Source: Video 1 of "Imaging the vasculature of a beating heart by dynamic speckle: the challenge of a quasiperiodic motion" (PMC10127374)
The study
The authors adapt a laser speckle method to hearts taken from pigs, kept beating outside the body on a perfusion module with warm oxygenated blood (34 °C) and paced at 80 beats per minute.

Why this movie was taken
It is the version computed in real time, covering one cardiac cycle. The heart is lit with a 785 nm laser and filmed through a polarisation filter crossed to the laser, without dye. Contrast is calculated over neighbouring pixels in each frame, then blended with the motion-corrected previous result. Grey level is the normalised inverse squared speckle contrast: brighter means more blurring of the speckle, taken as an index of moving scatterers such as red blood cells, although movement of the tissue can also affect it. Single panel, 800 × 800 pixels. Camera 102 frames per second (about 10 ms apart), exposure 2 ms; one cycle is about 0.75 s. No clock or scale bar. The paper does not label structures in these frames.

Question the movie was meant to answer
What can be made out on the heart surface with this calculation, and how does the image behave over a heartbeat?

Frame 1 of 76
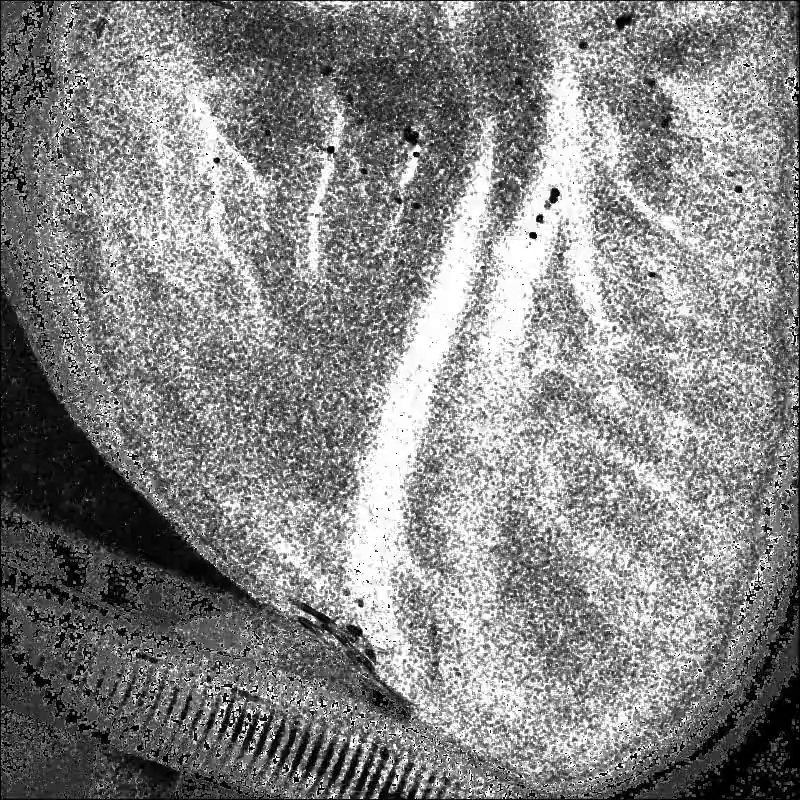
This is a pig heart kept alive outside the body, its muscle fed by warm oxygenated blood through coronary arteries that run over the surface, branch, and dive into the ventricular wall; veins return along similar routes. In beating hearts generally, contraction squeezes the vessels inside the wall, so left coronary inflow is strongest in diastole, while venous outflow is favoured in systole. The experiment asks whether moving red cells can reveal these vessels without dye while the wall itself shortens and twists at 80 beats per minute.

Here the surface vessels are carrying moving blood: a long trunk running toward the apex, and beside it a second trunk that divides into branches, give saturated speckle blurring, with finer branches over the neighbouring ventricular wall. The trunks probably lie near an interventricular groove, but arteries and veins cannot be told apart by this signal alone. The muscle between them gives a lower, grainy signal, which could combine capillary flow with wall motion; one frame cannot say how fast the wall is moving or which phase of the beat this is. The fading of branches along their length probably reflects narrowing or a deeper course into fat or muscle.

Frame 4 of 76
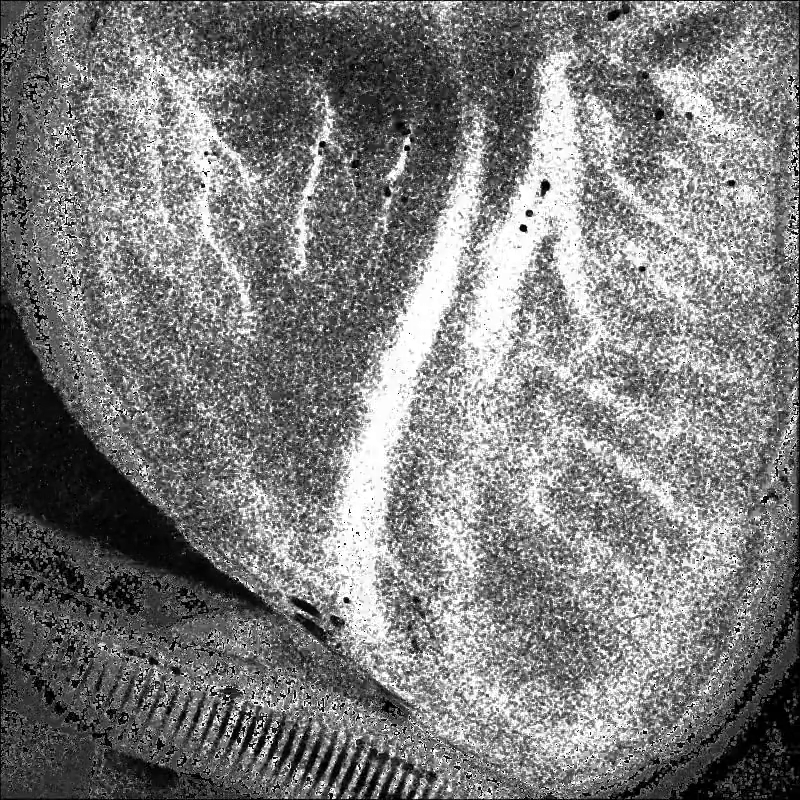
The ventricles are moving as a whole over these 30 ms: the trunks, finer branches and pinpoint surface spots drift steadily together while the support below the heart stays almost still. The apical end swings slightly further than the base, suggesting a small rotation, but distances between surface landmarks barely change, so I see no shortening of this wall. Whether this is early contraction or diastolic recoil remains open.

The trunks still give near-saturated blurring, so red cells probably keep moving through them, whereas the muscle signal falls somewhat and the trunk margins and oblique branches over the neighbouring ventricle become clearer. That selective drop is probably reduced motion-related blurring within the muscle, although a fall in microvascular flow, or the averaging of successive frames, could contribute. The slightly slimmer look of the trunks need not mean vessel narrowing, since a fading surround also sharpens their borders.

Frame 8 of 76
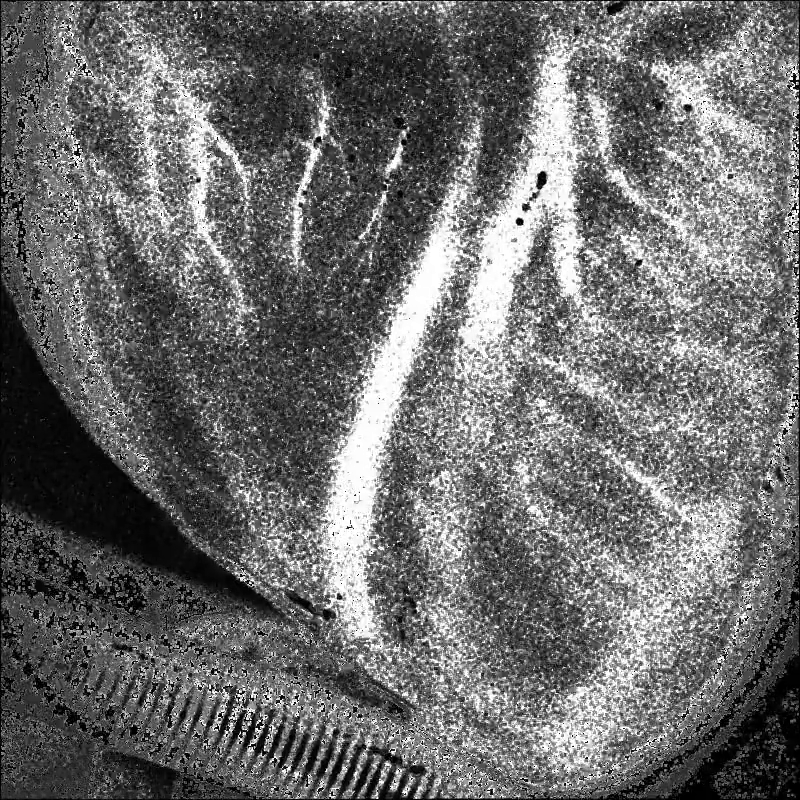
The fine surface vessels are emerging because the muscle's own signal keeps falling while blood within the vessels goes on moving. Over these 40 ms the small vessels on the ventricle beside the long trunk gain definition: one shows both limbs of a fork, another a side twig, and a third can be followed further toward the apex. They were probably carrying blood already, masked by blurring from the wall, so this need not mean new filling.

The muscle darkens unevenly, most clearly along that ventricle's outer flank and in a patch near the apex. The heart is still drifting and its apical end still swings furthest, without clear shortening, so bulk motion has not stopped; less internal deformation or slower microvascular flow are both possible. The long trunk stays saturated through most of its length, but its basal end progressively thins and dims. That could reflect slower local flow, or loss of motion blur over a segment lying deeper under fat. The phase of the beat remains unsettled.

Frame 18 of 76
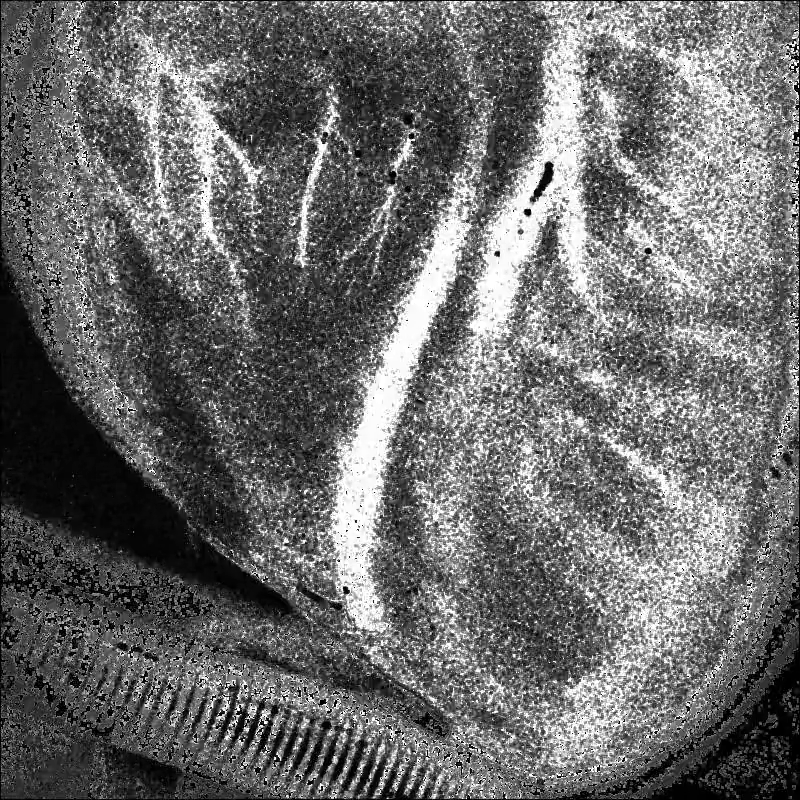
The heart is in a comparatively quiet part of its beat. Over these 100 ms the wall moves by only a fraction of the long trunk's width, turning slightly, and distances between surface landmarks hardly change. Such a slow phase is probably mid-to-late diastole, though wall motion also slows around end-systole, so the phase remains unproven.

The muscle's signal has stopped falling overall and becomes slightly less dark near the apex, suggesting that it had reached a low level of deformation or flow. Against this steadier wall, the small vessel nearest the long trunk resolves into two diverging twigs, probably an existing fork now unmasked. The oblique branches on the other ventricle come and go in clarity, so I would not infer pulses of flow.

Both trunks stay near saturation, consistent with continued red-cell movement, but saturation could hide changes in speed. The dark beads on the branching trunk are probably surface glints, not blockages: blood signal continues beyond them.

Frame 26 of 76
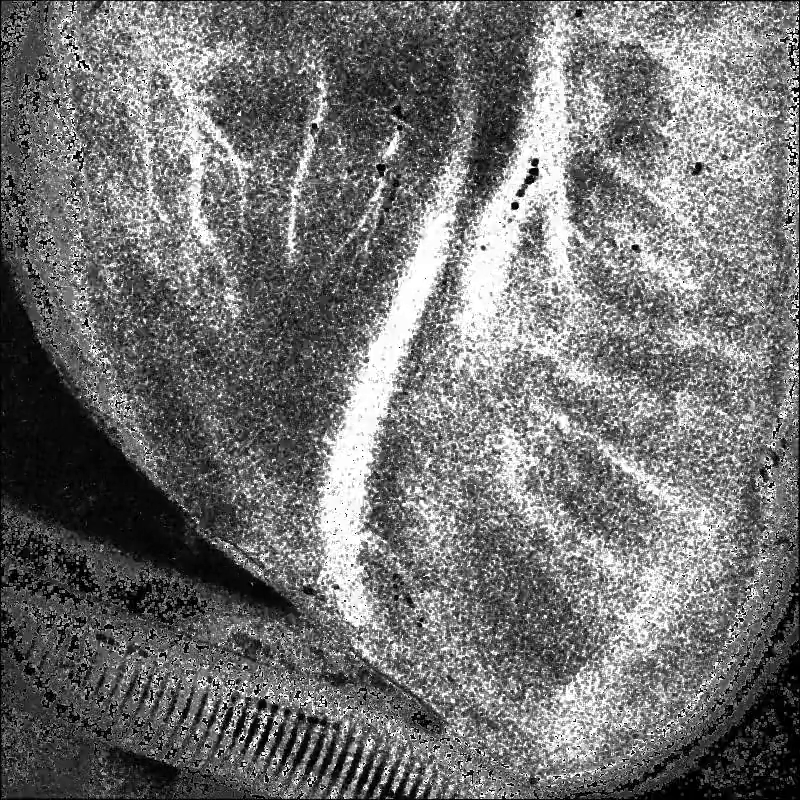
The heart is leaving its quiet phase: after about 30 ms with little displacement, the wall picks up a steady drift toward its dark outer flank, by about a third of the long trunk's width. Basal and apical landmarks travel almost equally far and the long trunk turns by less than half a degree, so this is whole-heart motion, not visible shortening. It could be the wall's response to atrial filling or the start of ventricular activation, or early recoil if the pause was end-systolic.

The muscle signal rises with the motion. The dark outer flank beside the small vessels fills in and their finest twigs lose definition, probably because wall movement again adds blurring, although returning microvascular flow could contribute. The dark streak on the branching trunk breaks into beads, supporting surface glints on a tilting wall.

The response is uneven: in the last 20 ms the muscle between the trunks near the base darkens and the long trunk's most basal segment dims slightly, while the rest of the trunk stays saturated. Slower local flow or changed viewing geometry could explain that, so I would not call it vessel narrowing.

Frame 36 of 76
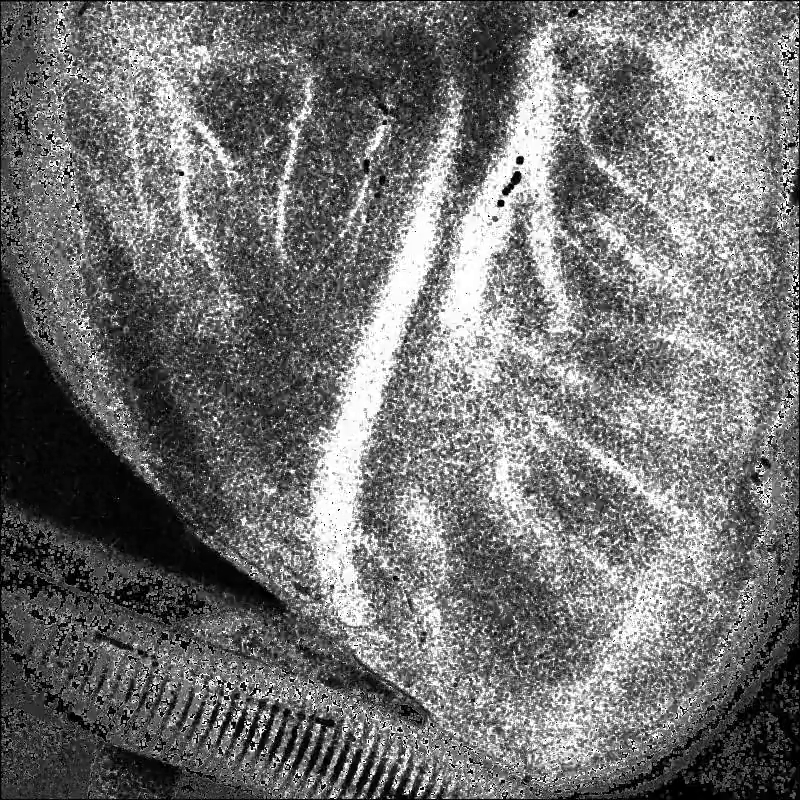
The heart settles from its drift into another quiet spell without visible ventricular shortening. The wall shifts by roughly a third of the long trunk's width, mostly in the first 60-70 ms, then nearly stops. The base now moves further than the apex, so the heart seems to pivot slightly about its apical end, while nearby landmarks keep similar spacing. That fits passive displacement, perhaps during filling, better than strong contraction, but is not proof of phase.

The rise in muscle signal I linked to possible ventricular activation was not sustained: the outer flank darkens again before lightening slightly at the end. As motion blur fades, the branching trunk's limbs and the oblique branches separate from the muscle, and a curved band emerges beside the apical part of the long trunk, probably an existing vessel unmasked.

The long trunk's basal segment regains signal, so its dimming was transient. Faster local flow or a changed viewing angle could explain that; recruitment of new vessels is unlikely this quickly.

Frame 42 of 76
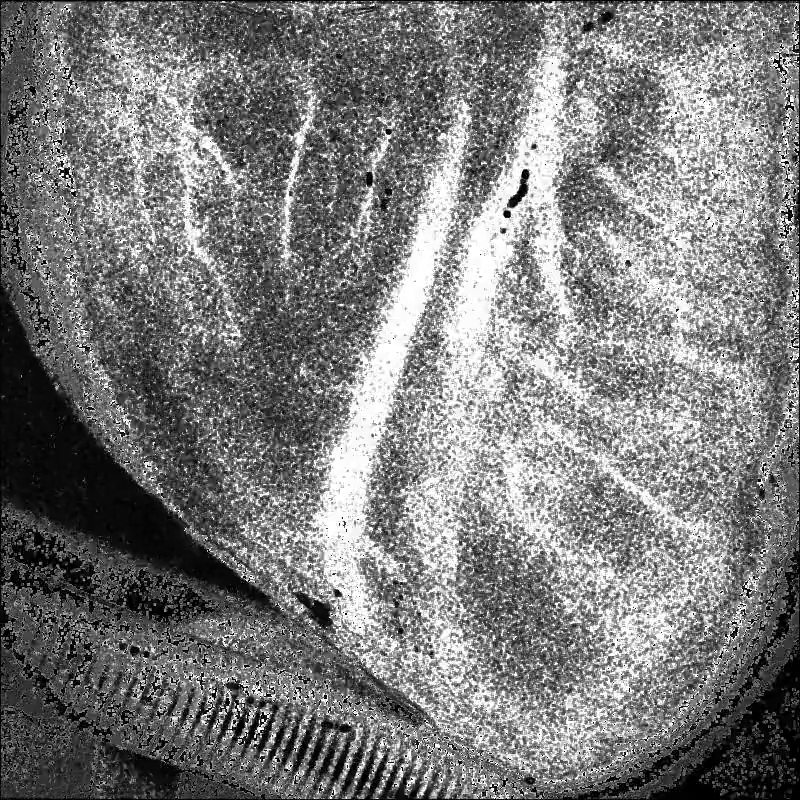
The ventricles stay quiet for roughly 30 ms, then begin a faster movement that may be the start of contraction. The basal vessels shift toward the apex by about a third of the long trunk's width, and the surface beside the apical part of the trunk follows by slightly less. The base also moves back toward the branching-trunk side further than the apical end does, turning the long trunk by just over a degree and undoing most of the preceding turn. This could be the first base-to-apex shortening with twist, but tilting or late filling could look similar, and spacing between landmarks falls by only about 1%.

The muscle signal rises with the movement: the dark outer flank and the muscle between the trunks near the base fill in, probably from motion blur. The branching trunk's apical-going limb loses its sharp end and merges into this background, while the curved band and oblique branches become harder to separate. Its basal part also looks grainier. In working hearts, contraction impedes intramural coronary inflow, but I cannot infer a flow drop here; the long trunk remains largely saturated.

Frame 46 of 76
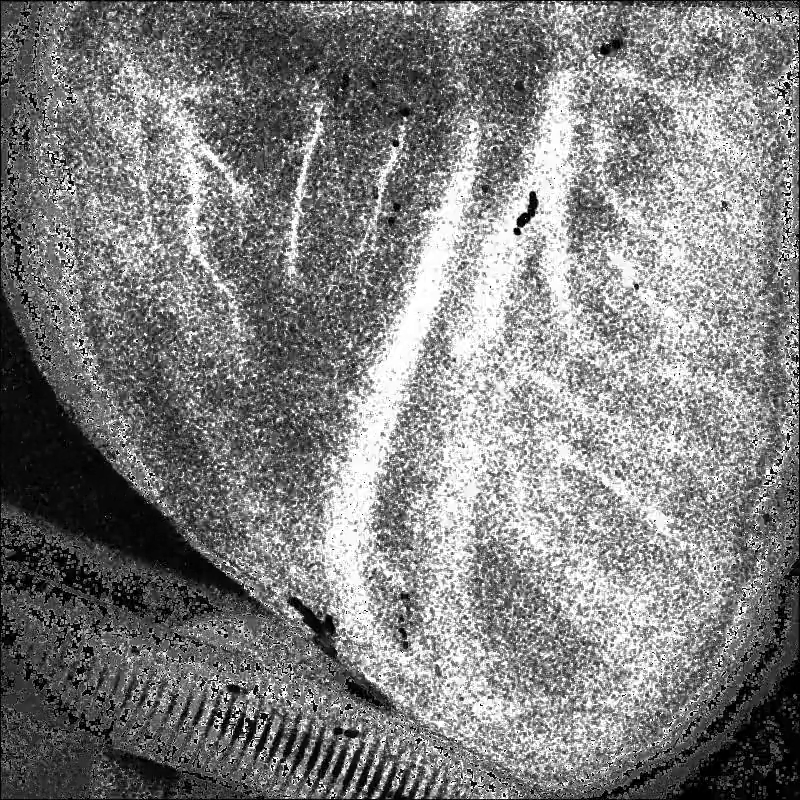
The ventricles are probably now contracting: their base moves toward the apex faster than the apical surface follows. Over these 40 ms basal vessels descend by a third to a half of the long trunk's width, most near the branching trunk, while landmarks near the apex descend by a little over a quarter. The base-to-apex distance falls by roughly 2% along the branching-trunk side and hardly at all along the fine vessels. This is the first clear shortening, though tilt of the wall could foreshorten the view. Filling would be expected to push the base away from the apex, which favours systole and makes the preceding quiet spell more likely diastole.

Signal rises over much of the branching-trunk side, where oblique branches fragment into the background, probably as deforming muscle adds blurring. Yet the branching trunk becomes grainier and the long trunk's basal margins fray. Added motion alone should not lower their signal, so slower flow is possible, as are imperfect motion correction and changed viewing angle. The long trunk's core and the fine vessels beside it remain distinct, so there is no sign of general flow arrest.

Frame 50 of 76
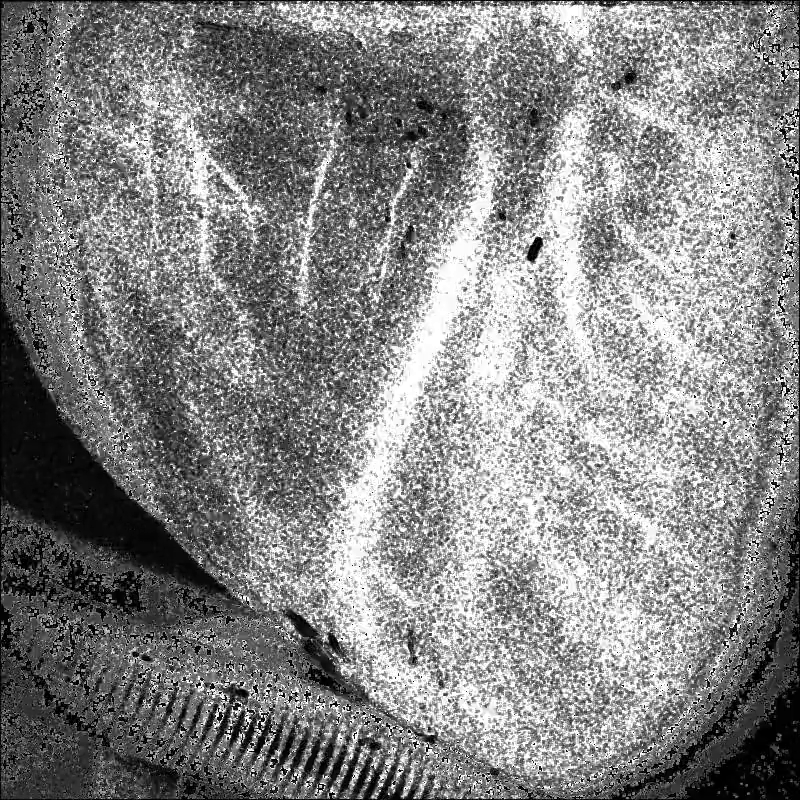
The ventricles go on shortening, which strengthens the case for systole. The base descends steadily and unevenly, by about two-thirds to three-quarters of the long trunk's width at the branching trunk but only two-fifths at the small vessels on the opposite flank; apical surface landmarks move from a quarter to a half of that width, taking perhaps another 2-3% off the distance on the branching-trunk side. The small vessel beside the fork keeps almost the same length, so tilt or uneven strain still limits this estimate. The base also moves sideways toward the branching-trunk side, as twisting or swinging of the heart could produce.

The branching trunk loses more of its saturated signal near the base, and one limb becomes detached from it by grainy muscle, while the lower oblique branches fade. Contraction squeezing vessels within the wall could slow inflow to these surface arteries, but their identity is unknown, and imperfect motion correction remains plausible. The long trunk keeps a bright core with frayed margins, and two fine vessels beside it remain continuous, so the loss is uneven rather than a general stop in flow. The fork's more distal twig blurs into the muscle, probably because the wall is deforming.

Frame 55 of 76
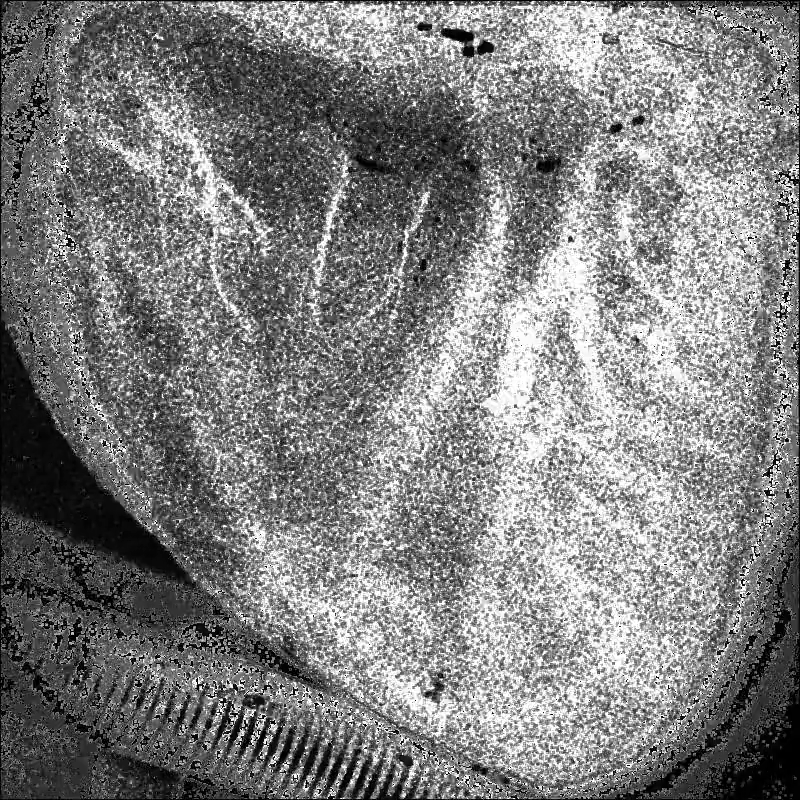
Systolic shortening continues, and surface vessels now respond differently. Over 50 ms the base descends by close to the long trunk's former width at the branching trunk and by about half that on the opposite flank, slightly slower at the end, drawing more basal tissue into view. The small vessel beside the fork looks shorter because its basal end descends further than its distal end, suggesting local wall shortening, although tilt or fading ends could contribute. The outline of that flank bulges outward by about a third of the trunk's width, as a heart growing rounder or rolling on its support could produce.

The long trunk loses saturation progressively, its apical half almost merging into the muscle, while the branching trunk's fork and limbs brighten and rejoin, making their earlier separation transient. Systole generally impedes left coronary inflow and expels venous blood, so an artery slowing beside an emptying vein is an attractive guess. In the paper's companion movie of this heart, computed differently, the long trunk dims at the same phase by shrinking to a thin axial streak, as expected if red cells slow first near the vessel wall; imperfect motion correction is therefore a less likely cause. The branching trunk's basal segment stays grainy, and uneven wall strain could still contribute.

The fine vessels remain visible and partly sharpen against darker basal muscle, so blood motion probably persists there, arguing against general flow arrest.

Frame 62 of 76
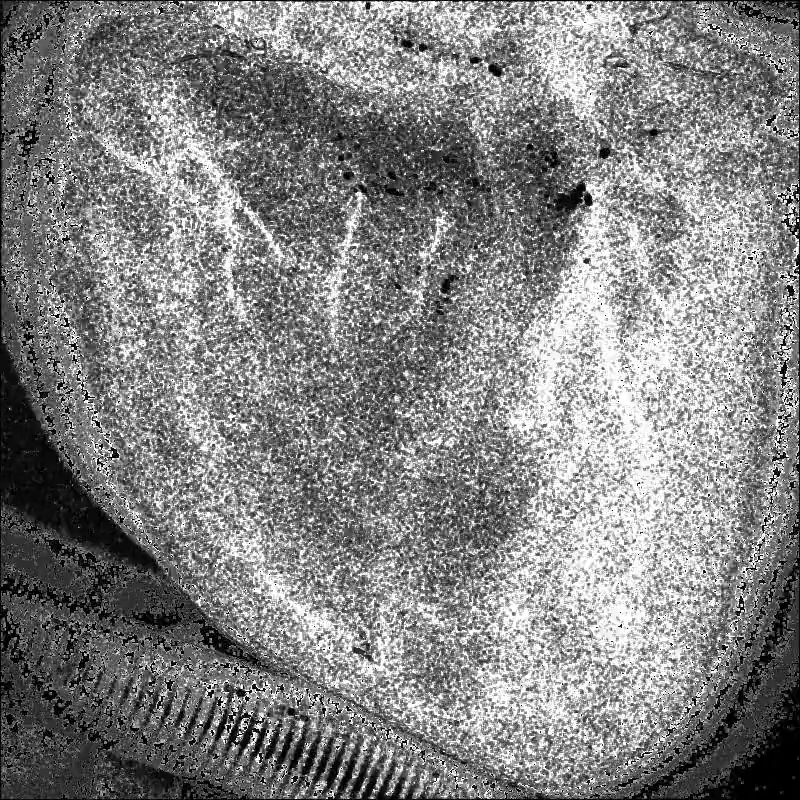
The ventricles are probably nearing the end of their shortening: over the first 50 ms the base keeps descending but slows, then almost stops, while sideways motion of the surface toward the branching-trunk side speeds up. The outline of the opposite flank bulges the other way, by a third to a half of the long trunk's width. Surface and outline moving in opposite directions fit twist or rolling about the long axis better than a simple sideways swing.

The long trunk fades almost to muscle level by about 40 ms, base included, while the branching trunk's limbs stay bright, though its basal stem dims. Tissue motion lowers speckle contrast even in a solid [PMC10112282], so wall motion should raise this signal; its loss therefore fits slowed red cells, strengthening the guess of an artery impeded in systole beside a draining vein. The companion movie shows the same loss with the trunk's outline still in place, so misregistered averaging is unlikely to be the main cause. Flow need not be zero, and a changed viewing angle could still contribute.

In the last 20 ms, as sideways motion quickens, a diffuse band returns along the long trunk's course. The branching-trunk side brightens until one limb merges into it, and the dark outer flank fills in. So broad a rise is more likely motion blur than resumed inflow. The fine vessels persist, though their distal ends fade.

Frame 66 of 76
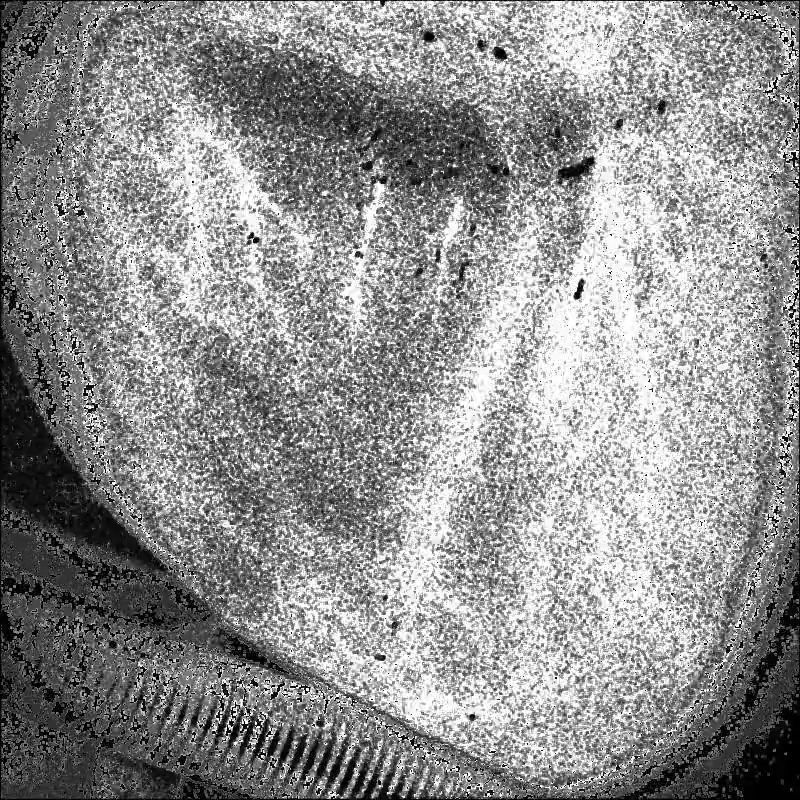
The ventricles have probably passed end-systole and begun to relax. Sideways motion dominates the first 20 ms, while the base near the branching trunk is already turning back; then the whole base recedes at increasing speed, by a quarter of the long trunk's width on the fine-vessel side and over half beside the branching trunk. The surface near the apex recedes by only about a quarter and swings sideways as far as the base, so the wall is lengthening while the heart rolls. Elastic recoil and the start of refilling would lengthen the wall this way, though tilt could contribute.

The long trunk stays faint for about 30 ms, then returns abruptly as a broad band along most of its length. The muscle on the outer flank toward the apex darkens at the same moment, so general motion blur alone explains this poorly. That fits red cells speeding up as relaxing muscle stops squeezing the intramural branches, and strengthens the guess of a coronary artery. The trunk gains clearly over its surround only in the last 10-20 ms. Local strain and averaging may still widen it.

The branching trunk remains bright but merges with its surroundings, so I cannot tell whether venous outflow changes. The fork near the flank blurs, while the two fine vessels beside the long trunk persist.

